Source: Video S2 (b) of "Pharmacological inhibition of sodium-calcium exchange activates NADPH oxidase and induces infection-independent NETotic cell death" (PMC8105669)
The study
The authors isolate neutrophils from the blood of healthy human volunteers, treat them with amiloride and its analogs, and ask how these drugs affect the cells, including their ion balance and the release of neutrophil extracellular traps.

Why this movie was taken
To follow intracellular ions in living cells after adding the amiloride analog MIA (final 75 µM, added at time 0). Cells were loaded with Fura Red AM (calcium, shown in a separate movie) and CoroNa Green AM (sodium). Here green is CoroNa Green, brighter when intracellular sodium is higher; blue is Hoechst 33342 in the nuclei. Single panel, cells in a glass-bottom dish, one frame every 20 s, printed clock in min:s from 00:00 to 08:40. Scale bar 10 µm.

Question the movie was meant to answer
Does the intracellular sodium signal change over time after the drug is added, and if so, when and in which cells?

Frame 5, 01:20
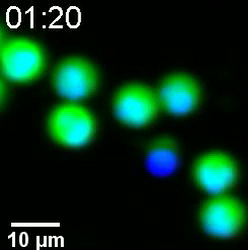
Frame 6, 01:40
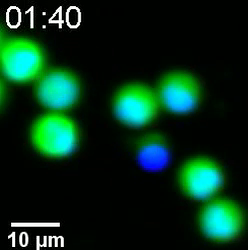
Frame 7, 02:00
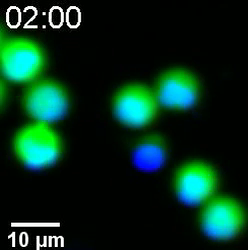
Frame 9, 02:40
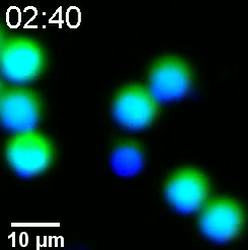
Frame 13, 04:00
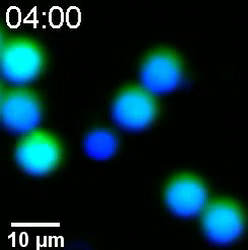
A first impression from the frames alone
Blue signal spreads from the nuclei to fill whole cells, and an anucleate-looking body gains it too. Seen: up to about 02:00 the blue marks compact, eccentric, often lobed nuclei. From 02:20 to 02:40 it broadens until most cells are nearly filled, and it stays that way. The docked body, with no blue signal before contact, also turns blue. The notes report that vehicle-treated cells keep lobed outlines. Chromatin decondensation cannot explain signal in a body without DNA. Inference: an intrinsically fluorescent amiloride analog may be accumulating in cells, perhaps in acidic granules or by weak-base trapping, or Hoechst may be redistributing into cytoplasm. If it is the drug, the channel gives an unplanned single-cell readout of uptake, and it would also confound Hoechst-based judgement of nuclear shape or NETs in this kind of assay.

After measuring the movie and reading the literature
Blue glow may be the drug, not DNA
About two minutes after the drug MIA is added, the blue channel meant to show only DNA spreads across whole neutrophils, most likely because drugs of this family glow blue themselves, although no dish without the DNA dye exists to prove it.

What cannot be shown comes first. No movie omits Hoechst, so the identity of the new blue light is inferred, and I could not run the tests that would settle it.

What is seen is clear. Neutrophils should show only compact, lobed nuclei in this channel. With MIA they do so for two minutes; then blue spreads across the cells. Median blue area goes from about 580 px to 1087 px by 03:20, and 4 of 4 tracked cells end larger. Saturated nuclei exaggerate area, but initially dark cytoplasm brightens in 2 of 2 stationary cells, from about 10 to 117 in one, while background stays near zero.

EIPA repeats it more slowly in the one independent drug field opened (638 to 1002 px). The one vehicle field keeps lobed nuclei, though its area and total blue drift up by 11-15%. Ionomycin shows no clear filling, but has only 9 frames and a small rise at the end. The MIA calcium movie shares the same field and is no repeat.

Two objects without earlier blue gain it on the same clock. The small body touched a brightening neighbour at that moment, so it is weak evidence. The bottom-edge object is cleaner, going from 0 to 25 by 03:20, but may have drifted into view. Conversely, a compact cell carrying some calcium dye grew only about 20%, which the drug account does not predict simply.

The drug's own glow is still the best account. EIPA and HMA were tracked in cancer cells by emission at 420 nm after excitation at 340-400 nm. MIA is a close relative but was not measured in any source I opened, and the published signal was punctate, not diffuse. Acid trapping is therefore untested. Chromatin spread as the main cause fits poorly, since the authors' fixed cells at 10 minutes still have compact nuclei with DAPI, although rounder with MIA. Extra or redistributed Hoechst remains possible.

Figure 3b prints the effect, apparently in this same cell pair, without comment. The text treats blue as nuclear stain. Figures 2 and 5 and the supplementary pictures, including S5 on ionomycin, remain unopened.

The lesson is modest: in these two drug fields, blue may mark drug entry, at about the time the paper's sodium and calcium traces turn, and early Hoechst shape should not be trusted. The 5-hour NET result does not rest on blue alone.

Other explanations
1) Hoechst redistributing from chromatin, or extra Hoechst uptake (about 18%). For: nuclei brighten as well; residual Hoechst in the dish is possible; the compact cell's small change fits neither model cleanly; analogs raise adriamycin uptake in CHO cells (abstract only). Against: the edge object had no earlier blue and no visible nucleus; but medium Hoechst could enter it, so this is not excluded. 2) Chromatin decondensation or nuclear swelling as the main cause (about 7%). For: NETs at 5 h; MIA nuclei look rounder at 10 min, so some real rounding may coexist. Against: fixed nuclei do not fill cells; cytoplasm brightens within 80 s; 2 of 2 objects without prior blue gain it (confounded). 3) Focus, saturation or display artefact (about 4%). For: saturation, slow upward drift in vehicle. Against: flat background, unsaturated cytoplasm rising about 10-fold in one cell and about 7-fold in another, stable green-disc area in 2 stationary cells. 4) Fura Red bleed-through at 405 nm (about 1%). Its emission is red (established knowledge); the edge object has almost none.

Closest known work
Nearest: PMC7118118 (opened, passages). It used intrinsic fluorescence of EIPA and HMA to show accumulation in breast cancer spheroids and, in fixed monolayers, perinuclear puncta partly overlapping LAMP-1, attributed to weak-base trapping. Same: drug class, EIPA itself, blue emission, cell accumulation. Left as new: MIA, live human neutrophils, minutes rather than hours to days, 75 rather than 10 uM, a diffuse pattern, and overlap with a Hoechst readout. PMC8869814 (opened, passages): HMA disrupts lysosomes; returned passages do not use its fluorescence. PMC8133316 (opened): no match for fluorescence. PMC1971774: abstract only. PMC8105669: source, opened.

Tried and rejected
Global gain rise as the cause (flat background). Contact transfer as the sole cause (edge object changes without a visible partner; drift caveat). My earlier wording that blue rises slightly before sodium dye falls is withdrawn: in 2 cells the two changes start together within the 20-s sampling, and green in one was already drifting down. Entry 'within a minute of reaching the cells' is withdrawn, since arrival was not measured. Small-body tracking after frame 8 and compact-cell tracking after frame 18 failed by merging. The EIPA and vehicle fixed regions include neighbours or moving nuclei and are weak support; the EIPA regions rise in 3 of 3.

